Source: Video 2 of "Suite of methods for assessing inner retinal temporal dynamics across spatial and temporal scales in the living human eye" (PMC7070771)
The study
The authors use adaptive optics optical coherence tomography (AO-OCT), a label-free method, to image the inner retina of two living people and develop ways to measure changes in its layers and cells over seconds, minutes and a year.

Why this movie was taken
It belongs to the minutes-scale part. It shows subject S2 (age 50, treated for ocular hypertension, otherwise normal), right eye, 12 deg temporal to the fovea. The view is en face, at the depth of the macrophage-like cells, at the surface of the inner limiting membrane on its vitreous side. Grey level is reflected light; there is no dye. Each image combines registered AO-OCT volumes from one time window, printed in the frame; the paper gives 0-4, 4-8 and 8-13 min for this subject. The field is about 1.5 x 1.5 deg, about 1 µm per pixel. Scale bar 100 µm. The file has 15 frames but only about 6 distinct, so images may repeat; the exact sequence is not stated.

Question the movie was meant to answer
Do the macrophage-like cells differ between time windows over minutes, and if so, in what way and where?

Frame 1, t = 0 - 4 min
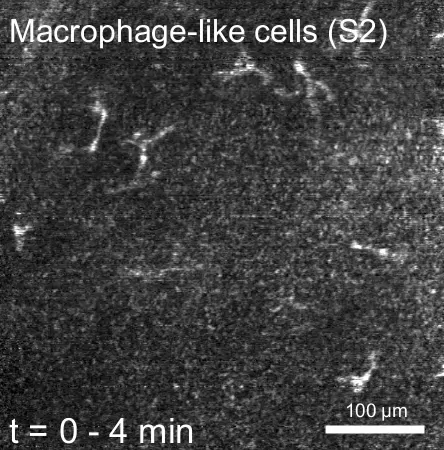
Macrophage-like cells are spread thinly over the vitreous face of the inner limiting membrane, the basement membrane on which Müller cell endfeet rest. Their position suits hyalocytes, the resident macrophages of the cortical vitreous, but their identity is open: in other human eyes such cells were not lost after the vitreous detached, which points to a retinal macrophage for most of them (PMC9329361), and reflectance alone cannot separate the two. From other work, resident macrophages clear debris and survey their surroundings by extending and retracting processes, often while the cell body stays put. Repeated imaging will test whether processes, bodies or both differ over minutes in a living human eye.

In this first window, roughly ten cells or parts of cells stand out from the weakly scattering surroundings, mostly well separated, as expected of tissue-resident sentinels with individual territories. Their forms are mixed: one cell sends several processes from a Y-shaped junction, reaching several tens of micrometres; its neighbour is a slender rod with thickened ends; others are compact with short arms. Two branched cells lie close together, their processes nearly meeting. Fainter arms may be thin, out of the plane or moving during the four-minute average. This branching would suit surveillance, but one window cannot show motility or establish activation.

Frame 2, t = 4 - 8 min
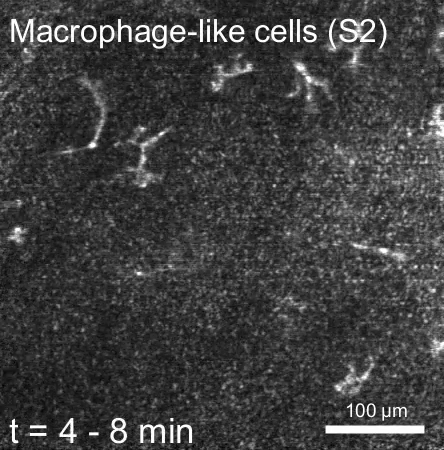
The macrophage-like cells are remodelling their processes while staying roughly in place, the pattern expected of surveillance. The Y-shaped cell keeps its junction, but its long lower process, tens of micrometres in reach, has given way to a short branched tuft. Its slender neighbour keeps its central shaft, yet now shows a curved arm about 30 µm longer at one end and a clearer side arm at the other. My earlier "rod" was therefore only one form, or the visible part, of this cell. The two cells that nearly touched have drawn apart: one has lost its near arm and branched on its far side, while the other's facing process is shorter. Near the lower margin, another cell has rearranged its short branches.

Actin-driven extension and retraction probably underlies this. The largest gains would be fast compared with brain microglial processes in other work, so some arms may instead have tilted into the imaged depth. The isolated elongated cell barely changed, arguing against a field-wide shift.

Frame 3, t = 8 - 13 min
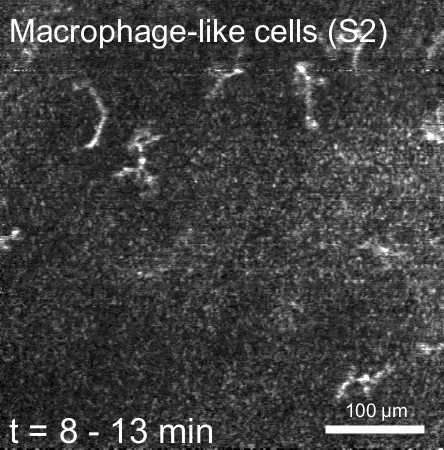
The macrophage-like cells continue to probe from near-fixed sites, and the changes now run in both directions. The curved slender cell has lost sight of the roughly 40 µm side arm at its lower end, although its shaft persists. The Y-shaped cell keeps its axis, shortens one upper arm and sends a clearer arm sideways from its lower tuft. Of the pair, one cell's lower process reaches about 15-20 µm farther and ends in a knob while its side arms shrink; its partner looks simpler, though a noisy scan line crosses it. The cell near the lower margin has opened from a compact cluster into longer, spread arms.

Gain and loss within the same cells favour local actin turnover over directed migration or a shared response to injury. The isolated elongated cell, earlier nearly unchanged, keeps its bright centre but its arms blur, perhaps through movement during averaging or leaving the imaged depth. Either could also hide intact processes elsewhere.

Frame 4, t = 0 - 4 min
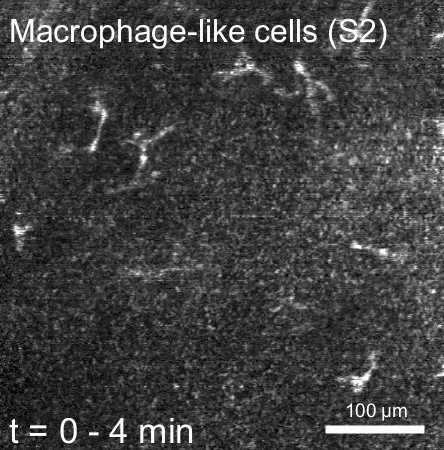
The movie has looped to its first window, so the cells have not reverted; the first and last windows now show their net change over roughly eight minutes. The macrophage-like cells kept their anchor points while their arms were rebuilt. The Y-shaped cell's bright centre, the slender cell's shaft and the brightest end of the right-hand cell of the pair stay within a few micrometres, yet the slender cell ends with a curved arm about 30 µm longer, and the Y-shaped cell has swapped its long lower process for a tuft. The right-hand cell of the pair loses the curved arm facing its neighbour, shortens the one on its other side, and ends with a longer, knobbed lower process.

The slender cell's arm had already reached nearly its full length by 4-8 min, so if it truly grew, rather than tilting into the imaged depth, it averaged about 7 µm per minute between the first two windows and then nearly stopped. Damage-directed microglial processes in mouse cortex advance at roughly 1-3 µm per minute (PMC6513965), so simple growth would be unusually quick. Anchored bodies with independently changing arms fit local cytoskeletal turnover during surveillance. The cell near the left margin follows the same rule: its brightest spot stays within about 2 µm while the rest of its reflecting material shifts roughly 10 µm toward the margin, which favours redistributed processes over displacement of the body.

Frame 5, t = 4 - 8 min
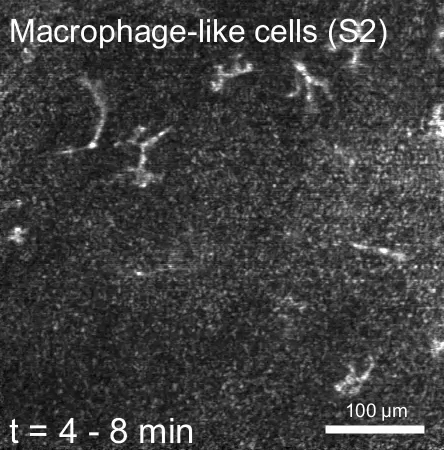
The movie is replaying its second window, so this is the same remodelling seen again and not a repeat response. The paired macrophage-like cells give the clearest view of it: their facing arms, about 10 µm apart before, now end roughly 45 µm apart. The left cell loses its near arm, which accounts for most of the gap, and the right cell's near arm ends about 12 µm closer to its body. That arm now visibly joins the shaft, so the separate curved segment seen earlier was probably the same cell. Its bright end holds position, which argues against the cell moving away. In neonatal mouse retina, microglial processes grow slowly and collapse quickly, and contact repulsion best explains the cells' spacing (PMC8608893); contact withdrawal is possible here, but one pair cannot exclude independent retraction.

The slender cell's lower side arm was already faintly present along the same path, so it may have brightened or come into the imaged depth instead of growing; the upper curved arm is better evidence of extension. At the right margin, near the lower-margin cell, bright cell material now lies about 25 µm from where it was in the first window, which could be a moving cell or another part of one cut by the field edge. The faint elongated cell below the Y-shaped cell shows less of its length, which could be retraction or loss from the imaged depth.

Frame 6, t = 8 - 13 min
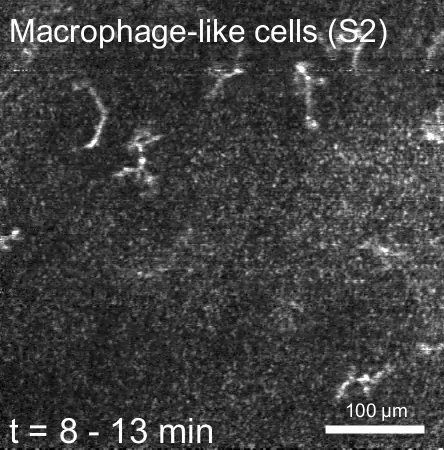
This is the third window replaying, so the remodelling is the same; its clearest new detail is in the macrophage-like cell near the lower margin. That cell unfolds rather than moves off: its looped cluster opens into an arch, its span grows from roughly 50 to 65-70 µm, and its hooked upper arm is replaced by one reaching outward, ending about 25 µm away, while its brightest spot stays within about 2 µm. A swinging arm or a retraction paired with new growth would both fit, and a five-minute average cannot separate them.

The isolated elongated cell keeps its bright centre within about 2 µm, so misregistration does not explain its neighbour's change. Because that neighbour stays crisp, the elongated cell's blurred arms probably reflect local movement or a depth change. The cell at the left margin stretches toward the edge while one end stays bright near its former centre, which again favours reshaping over body displacement. The bright material at the right margin, near the lower-margin cell, keeps its level along the margin but now reaches about 15 µm farther into the field, so at this step it looks more like an extending arm than a cell still travelling along the edge.

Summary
Macrophage-like cells, either hyalocytes or retinal macrophages, sit sparsely on the vitreous face of the inner limiting membrane and appear to survey it by reshaping their processes from near-fixed sites. At 0-4 min they had mixed forms: Y-shaped, slender, compact, and a pair whose arms nearly met. By 4-8 min the slender cell showed a curved arm about 30 µm longer, the Y-shaped cell had a tuft in place of its long lower process, and the gap between the pair had opened from about 10 to over 40 µm. By 8-13 min the slender cell's lower side arm was mostly lost from view, one cell of the pair had a longer, knobbed process, and the cell near the lower margin had opened into an arch. Gains and losses within single cells fit local actin turnover, though actin was not imaged and movement through the imaged depth could contribute. The later replays are the same three windows, so the cells did not cycle.

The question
Yes, the cells differ between windows, and the movie shows this clearly for their processes. Arms lengthen, shorten, branch and change direction at both transitions, 0-4 to 4-8 and 4-8 to 8-13 min. The slender cell, the Y-shaped cell, the pair and the cell near the lower margin show it best, so change is spread across the field but unequal among cells. The fine speckle of the background and the isolated elongated cell's centre stay within about 1-3 µm throughout, so a field-wide shift is not the cause. The movie only partly answers whether bodies move: most bright shafts and junctions, and the brightest spot of the left-margin cell, stay within a few micrometres, and the one possible exception is cut by the right margin. Cause and function remain untested.

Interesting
First, bends, junctions and ends persist while arms change, notably the slender cell's lower bend and the bright upper end of the pair's right-hand cell. The study's companion movie of the other subject shows a similarly fixed bend with changing arms. They could be cell bodies or adhesion sites on the membrane. The stability is clear, its meaning uncertain. Faster AO-OCT with depth tracking, plus integrin staining of donor or animal tissue, would test it.

Second, the pair's arms withdraw after nearly meeting, and the gap is still open, at about 50 µm, at 8-13 min. This could be contact avoidance, as proposed for microglia in mouse retina (PMC8608893). Confidence is low from one pair; many encounters should be compared with retractions of arms that have no neighbour.

Third, motility is unequal. The elongated cell barely changes at first, while bright material at the right margin lies about 25 µm away between the first two windows, then extends about 15 µm inward. That could be a migrating cell, or different parts of a cell cut by the field edge. Unequal remodelling is fairly sure, migration is not; a wider field and longer tracking would decide.

